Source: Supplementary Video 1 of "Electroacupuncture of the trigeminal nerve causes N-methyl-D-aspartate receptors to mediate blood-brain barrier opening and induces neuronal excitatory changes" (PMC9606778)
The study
The authors apply electroacupuncture (EA, pulsed current through acupuncture needles) to head points supplied by the trigeminal nerve in rats and mice, and examine blood-brain barrier permeability and neuronal activity at different current intensities.

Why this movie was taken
It belongs to the in vivo calcium imaging part, done in C57 mice. A virus (AAV2/9-CaMKIIa-GCaMP6f) was injected into the S1BF area of the sensory cortex so that glutamatergic neurons of layer 2/3 carry the calcium sensor GCaMP6f, whose fluorescence rises with calcium. Images were captured at 20 Hz with a head-mounted microscope (Inscopix) through a cranial window. Four greyscale panels are labelled: Before EA (top left), EA 1mA (top right), EA 3mA (bottom left), EA 5mA (bottom right). The analysis used ΔF/F images; whether these panels are ΔF/F is not stated. No clock or scale bar is visible in the frames seen, and playback speed is not given. Whether all panels show the same animal or field is not stated.

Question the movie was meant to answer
How does the calcium activity of these neurons, in amount and timing, compare before EA and during EA at each current intensity?

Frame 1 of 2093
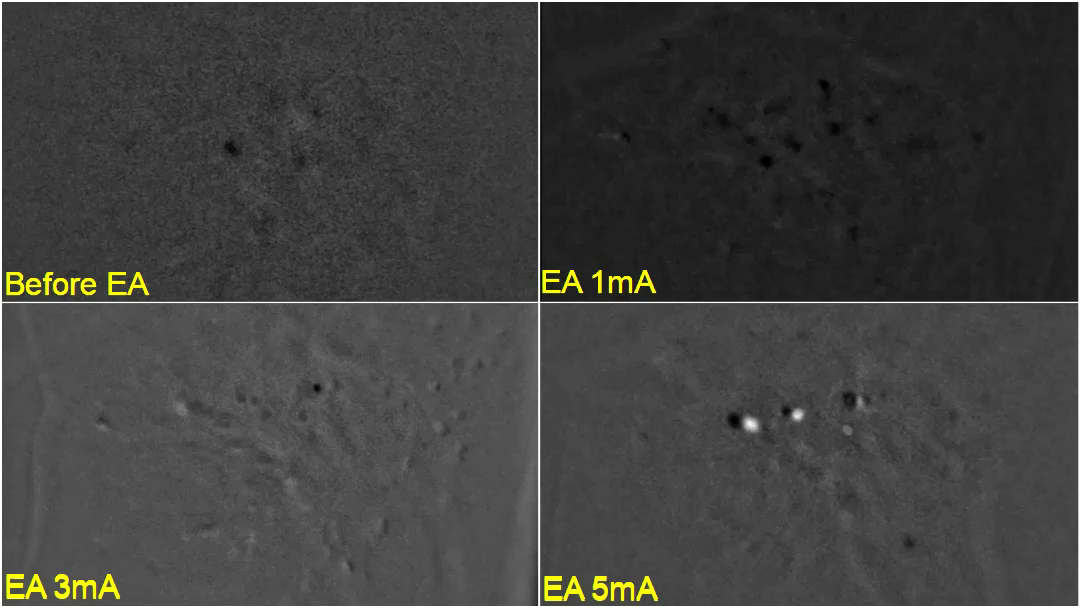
The cells here are layer 2/3 excitatory neurons of the mouse barrel field, the cortical area that receives whisker and face input from the trigeminal nerve through brainstem and thalamus. When such a neuron fires, calcium enters through voltage-gated channels and GCaMP6f brightens. In other work the sensor rises within tens to hundreds of milliseconds and decays over several hundred, so it reports bursts better than single spikes. These neurons normally fire sparsely, held down by strong local inhibition. The experiment asks whether stronger current through trigeminal-territory needles recruits more of them, more often or more synchronously.

At this moment most neurons are quiet. Before EA one soma stands out, darker than its surroundings, and at 1 mA about ten do. If the panels are ΔF/F, these are probably cells below their own average, at rest now but active at other times. At 5 mA two somata shine brightly, consistent with high calcium, but each sits against a dark twin, as does a fainter pair nearby. They could be active cells beside silent ones, or single cells shifted by brain movement; the relief-like edges at 3 mA also suggest movement. Background differs between panels, so one frame cannot rank the currents.

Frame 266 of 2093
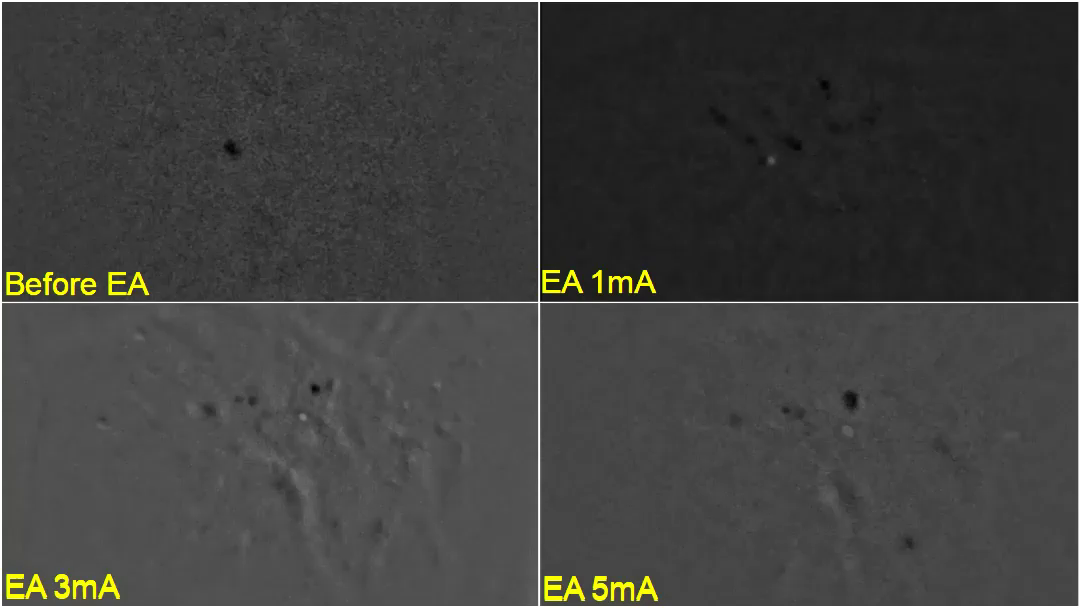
Stimulated neurons are firing to a regular beat that the pre-EA neuron lacks. At 5 mA, the two bright somata fade by about frame 21, flare again at 29, then more weakly near 65, 77 and 97, as if repeated bursts reload calcium while the response adapts. Their dark twins stay dark throughout, so these are separate cells, not one shifted image. A small outlying cell flashes twice in each 36-frame cycle (21, 37, 57, 73). A third soma stays bright but dips with the early flares (25, 61, 97), which could be brief inhibition or a small focus shift.

At 3 mA, one soma flares at 9, 45, 81 and 117 while a nearby cell stays dark, and vessel-like relief returns at 85, 121, 157 and 193, so the tissue also moves on a 36-frame cycle. Such regularity suggests pacing from outside, probably by the stimulator, although its timing is not marked.

At 1 mA no beat is evident. A cell at or touching a dark one brightens from about 205 and fades over some 80 frames, while a few other dark cells drift toward background. Before EA, the dark soma brightens briefly near 175 and is dark again by 190, probably a spontaneous burst followed by calcium extrusion.

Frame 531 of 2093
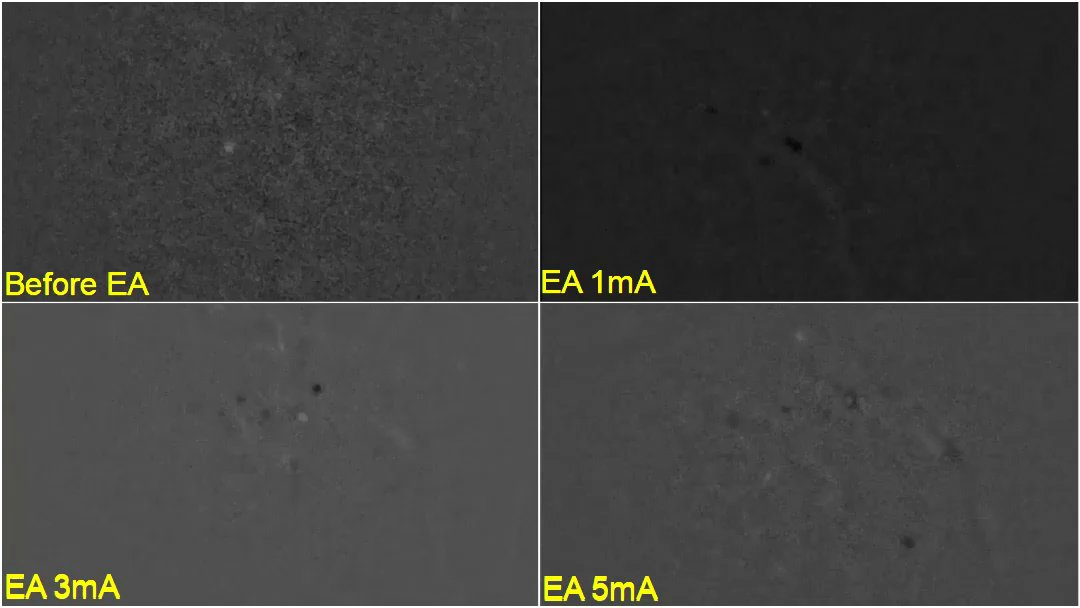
The largest and longest calcium rise in this interval comes from a neuron recorded before EA. It is dark until about 373, climbs steeply by 397, is strongest between about 420 and 470 and is still above its surroundings at 531. Because its signal lasts far longer than the brief flares elsewhere, repeated bursts probably kept calcium entry ahead of extrusion. A second, fainter neuron dips near 310 and brightens as this burst begins, perhaps sharing input.

At 5 mA the beat continues. A small central cluster flares near 313, 353 and 421, and an outlying cell flashes every 36 frames from 289 to 505, with a second flash between. Shared drive at fixed times would explain this better than chance coincidence.

At 3 mA, vessel-like relief comes and goes rather than disappearing: it is absent at 310 but present at 325, 361, 397 and 433, so the tissue keeps moving on the same cycle. One neuron stays dark throughout.

At 1 mA, the cell bright at 266 is dark by 310. Two others are bright at 443, and one of them, previously dark, crests again near 477, so a beat may be emerging there. Several other dark cells drift slowly toward background without flashing, which fits baseline drift better than bursts. Spontaneous firing alone can be strong, and no ranking by current emerges.

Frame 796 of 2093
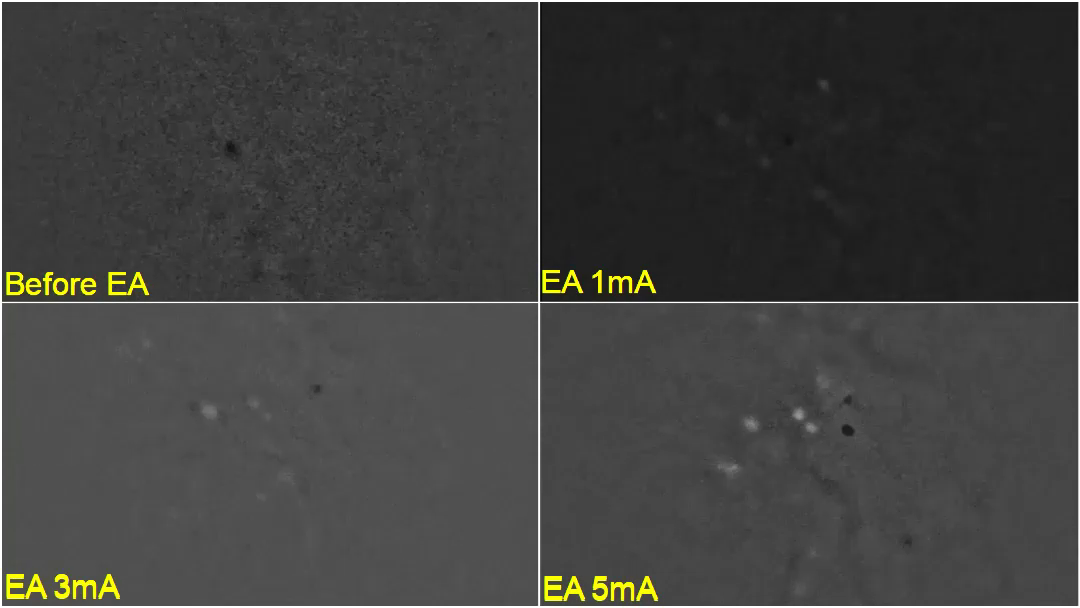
The strongest shared event so far comes from neurons at 5 mA. Between frames 757 and 761 at least four central somata brighten together while two neighbours darken sharply. The group fades by 777, then flares again at 781 and 797, so its spacing follows the earlier beat. The darkened cells may be inhibited by the active group, though a small focus shift could also dim them. An outlying cell flashes at 757 and 793, just ahead of two of these flares; its second flash per cycle has become rare since about 541, possibly adaptation.

At 3 mA, three neighbouring somata now brighten together, clearly at 705 and 777, with further flares at 725, 741 and 761. Their timing is shared, not sequential. Each follows vessel-like relief by four to eight frames (697, 721, 733, 757, 769), so one periodic cause may move the tissue and then excite the cells; the flares persist after the relief is gone, favouring real calcium entry.

At 1 mA, one neuron crests about every 36 frames from 549 to 797, and several weaker cells join by 796.

Before EA, the burst is over by about 565. From about 635 that panel repeats its opening images, so the dark neuron at 796 is not a new observation. Rhythmic multicell events now occur at 3 and 5 mA, but cannot be tied to individual pulses.

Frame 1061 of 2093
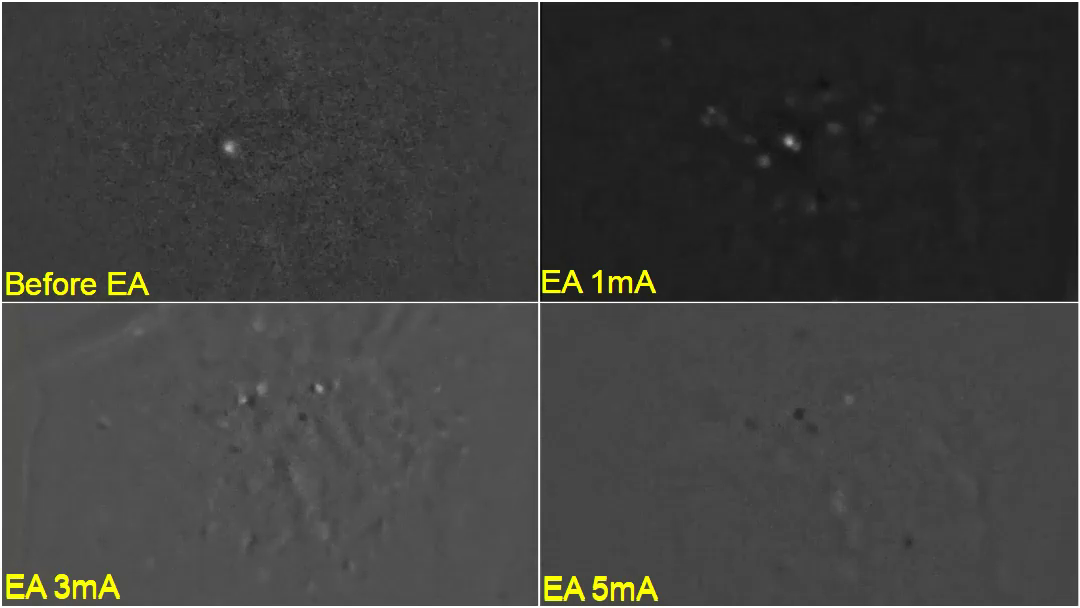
The strongest sustained group activity now comes from neurons at 1 mA. An adjacent pair lights up from about 945, where a dark cell sat at 796, and about ten neighbours are bright by 1061. The pair and a flanking cell do not simply stay on: they crest together near 953, 1005, 1021 and 1057 and dim between, so calcium is pumped up in repeated bursts with the 36-frame spacing already seen at higher currents. Shared thalamic input or recurrent excitation could carry this rhythm. Other members rise slowly without crests, which could be recruitment or baseline drift. One neuron bright at 796 is dark by 1061, so membership changes.

Before EA, the familiar neuron brightens faintly at 929 and strongly from 1017, with a fainter neighbour, but this is the first clip shown again and adds no second burst.

At 5 mA, the 796 group is quiet by 840 and continues as smaller flares; outlying cells flash every 36 frames, including at 973, while the central cells are dark between flares at 884 and 1061.

At 3 mA, a compact group flares at 849, 885, 921 and 957 without relief at those moments, so it probably reflects real calcium entry. At 973 the tissue shifts and its vessel edges stay displaced through 1061, so bright-dark pairs there are less secure than before.

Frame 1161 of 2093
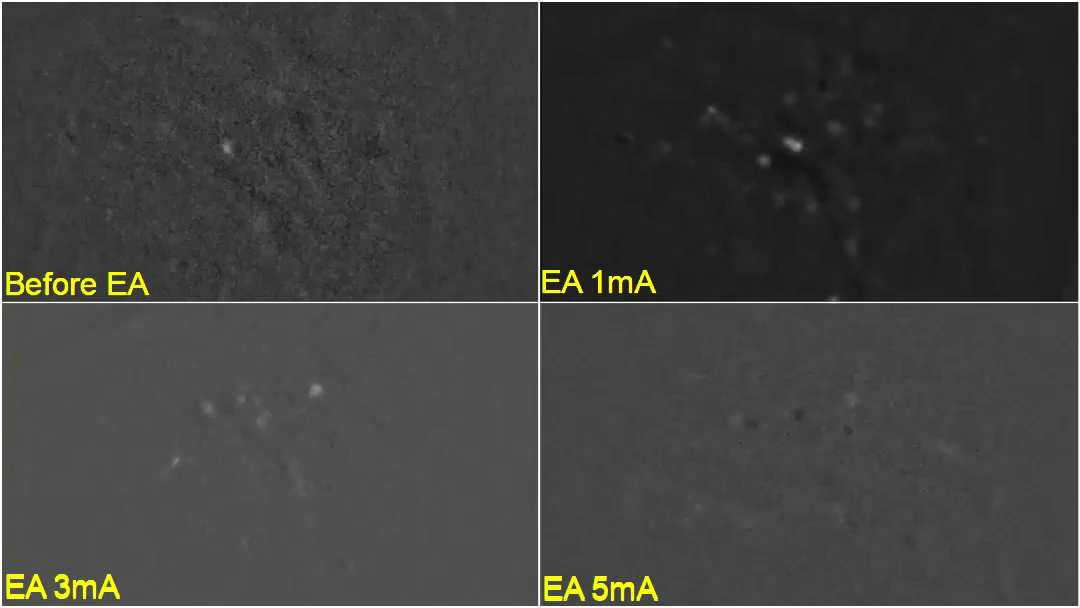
Neurons at all three currents keep flaring in brief, regularly spaced bursts. At 3 mA, neighbouring somata flare near 1065, 1085, 1101, 1121, 1137 and 1157, two beats per cycle, and about five cells are bright at 1161. One soma is bright in every view from 1061 to 1161, including when relief is absent, but its signal has climbed slowly since about 900 with little sign of the flares, so its steady brightness may be slowly rising resting calcium or baseline drift rather than repeated firing.

At 1 mA, the ensemble keeps largely the same members. Its central pair crests near 1077, 1093 and 1125, dims at 1144 and is rising again at 1161. Renewed firing on top of elevated calcium explains this better than one long decay.

At 5 mA, activity is brief rather than absent. At 1069 two central somata turn sharply dark; by 1081-1085 cells at both margins and two central neurons are bright, and marginal cells flash again at 1117 and 1153. The quiet moments at 1061, 1111 and 1161 fall between these beats. The paired darkening could be inhibition or a brief focus shift, since some movement accompanies it.

The pre-EA panel still shows its first clip again, with the familiar burst fading by 1161. How active a current looks therefore depends on where in the cycle it is viewed.

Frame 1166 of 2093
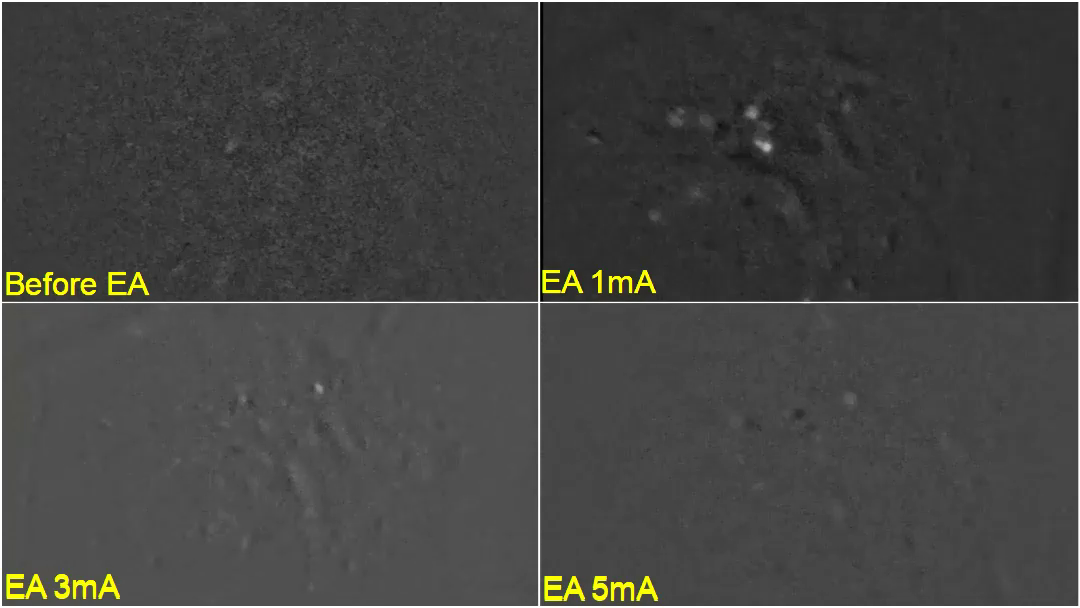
The 1 mA neurons do not swap roles within five frames; a second recording of them begins here. Between frames 1161 and 1165 the whole panel changes background level at once, and the cell pattern reappears shifted sideways, so the layout largely matches while the moment does not. The new clip opens with an elongated central pair and several neighbours rich in calcium, but whether the cells missing or added across the join changed activity cannot be known, because the time between the recordings is unknown.

At 3 mA, most of the active group vanishes as the vessel-like relief returns, so movement may mask calcium there, and the slowly brightened soma is still visible. At 5 mA, one soma that dimmed near 1157 is back to its usual brightness while a dark neighbour fades toward background. That is recovery from the last beat rather than new recruitment. Before EA, the familiar neuron is dimmer, on the declining part of the replayed burst. No current-dependent response can be inferred from this abrupt change.

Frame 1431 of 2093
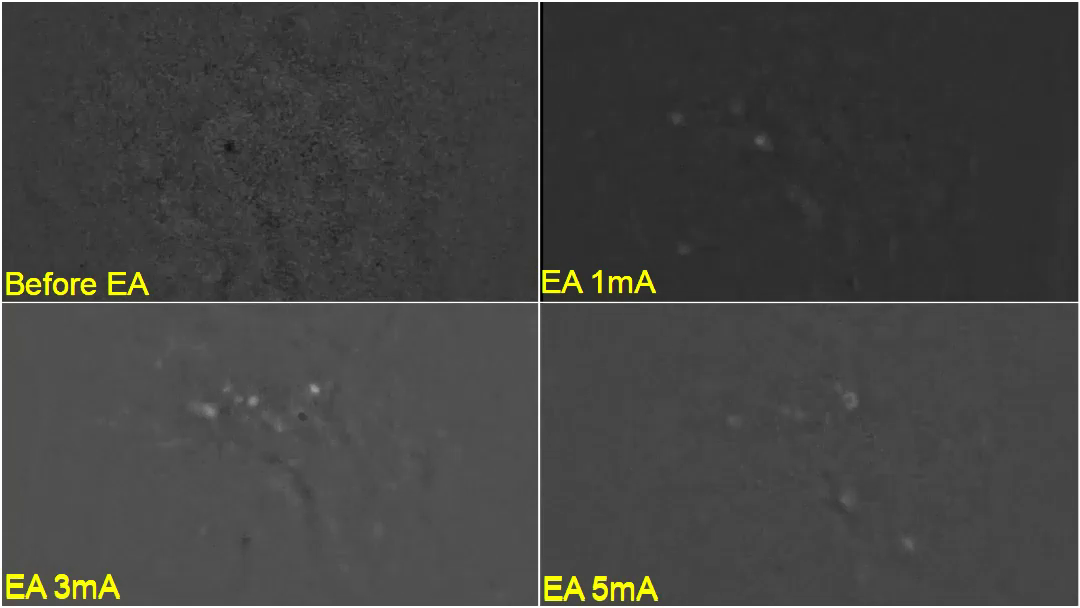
Neurons at every current now fire as rhythmic groups. In the second 1 mA recording, the cells bright at its opening fade by about 1195 and the central pair is dark from 1254 to 1333. It then fires strongly at about 1345, 1381 and 1417, with a weaker flare at 1361, and nearby cells crest with it. The same cells return every 36 frames, so common periodic input is more likely than spontaneous re-ignition.

At 3 mA, neighbouring somata flare twice per cycle (1209, 1229, 1245, 1265). A dark cell beside them is not merely unrecruited: it darkens further at these flares, probably through local inhibition or a slight focus shift. The soma bright in every view has plateaued after its slow rise, so resting calcium or baseline drift is likelier than continuous firing.

At 5 mA, a central group flares near 1229, 1265, 1301, 1337, 1373 and 1409. A ring-shaped soma, which fits cytoplasmic GCaMP6f excluded from the nucleus, stays bright between flares but dims at many of them, together with a dark neighbour. A distant cell that was dark from the start turns bright gradually between about 1300 and 1431, without flashing.

Before EA, the replayed burst ends by about 1210 and the clip starts a third time near 1267. Stimulated groups have a beat that the pre-EA recording lacks, but the currents show no clear order.

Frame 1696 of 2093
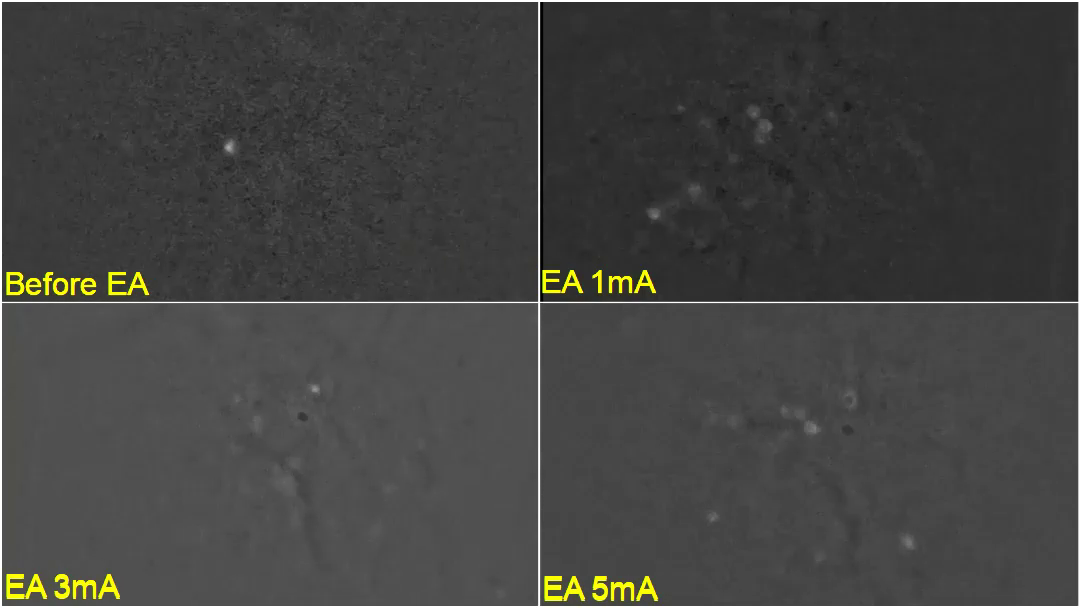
The excitatory neurons at all three currents continue to burst on the shared 36-frame cycle. At 5 mA, one central soma flares at 1445, 1481, 1517, 1553, 1589, 1625, 1661 and 1697, and is the cell shining at 1696 beside a small cluster. Such even spacing points to external pacing, probably by the stimulator. An outlying neuron joins from 1481, so recruitment widens slightly, while the ring-shaped soma and its dark neighbour dim with many flares.

At 3 mA, a group flares at 1537, 1573, 1609, 1645 and 1681, now mostly once per cycle instead of twice, which may mean that one of the two beats no longer reaches threshold. The persistently bright soma does not follow these flares.

At 1 mA, neurons near the earlier central pair still flash around 1489, 1521, 1557, 1593 and 1629, more weakly than before. At 1669 a different set lights up, two cells near the middle and two farther away, while the earlier central pair is not bright. That picture then stays fixed through 1696, so it shows one moment of activity and not sustained firing.

Before EA, the familiar neuron is dark until about 1640 and bright at 1652 and 1696, but this is the same burst shown for the third time. Activity still does not rank by current.

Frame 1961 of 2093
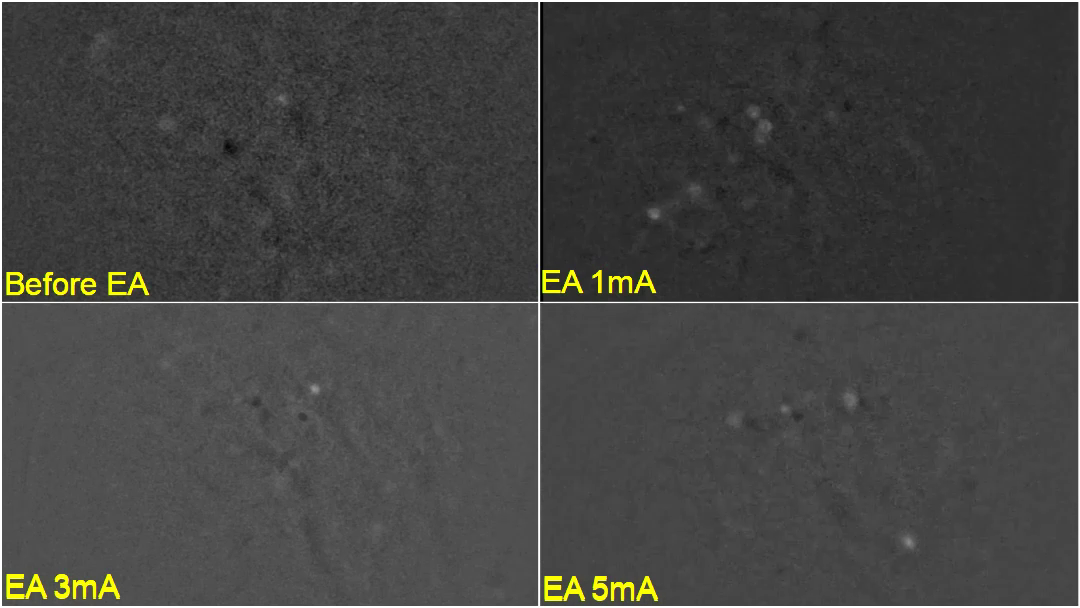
Neurons at 3 and 5 mA keep their beat, while the other two recordings no longer give new information. At 3 mA, neighbouring somata and an outlying cell flare together at about 1717, 1753, 1789 and 1825 and fade between, once per 36-frame cycle. The brief shared rise seen at 1784-1789 is thus one of a series, driven by common periodic input. The always-bright soma does not vary with it, which supports a raised baseline. After about 1841 the cells stop changing entirely, consistent with a held last image.

At 5 mA, the neuron that was strongest at 1696 is quiet by 1740 and fires again around 1809, 1825 and 1845, while an outlying cell flashes every 36 frames from 1729 to 1945. The ring-shaped soma is hollow at the beats and filled between them, and a distant cell stays bright.

Before EA, the third showing of the burst fades by about 1830. Another neuron brightens gradually as the burst ends, and two fainter ones are visible on the last image, held from about 1897; activity can pass to different cells without current. The 1 mA cells keep the picture fixed since 1669. Persistence in these three panels says nothing about calcium, and no current ranking follows.

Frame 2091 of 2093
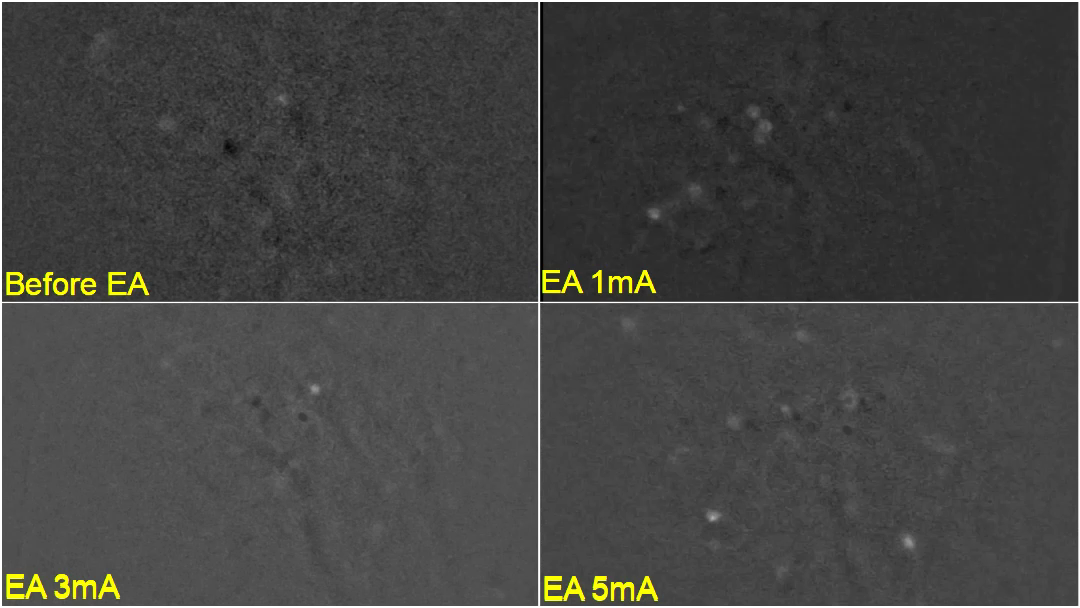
Neurons at 5 mA are still recruited on the 36-frame beat. Outlying cells flash first (1981-1985, 2017-2021, 2053-2057 and 2089) and a small central cluster follows a few frames later (1989, 2025, 2061), each fading within about ten frames as calcium is extruded. A core of cells returns at every beat; others are optional. One distant cell flares strongly only at 1985, whereas a neighbour beside it fires at 2017-2021, weakly at 2053 and strongly at 2089. Common periodic drive with variable success in each cell would give this pattern.

The ring-shaped soma is filled when its lower neighbour blends into background (1961, 2069) and hollow when that neighbour is dark (1985, 2005, 2021, 2053). Both changes recur with the beat, which suggests shared inhibition or a small focus shift affecting both. The distant soma that never dims rose slowly earlier and shows no flashes, so it may have raised baseline calcium.

Cells in the other three panels do not change, because each has reached a held image. The livelier 5 mA ending therefore cannot rank the currents. Locking to single pulses cannot be tested, but a slower periodic drive, absent from the pre-EA recording, is evident.

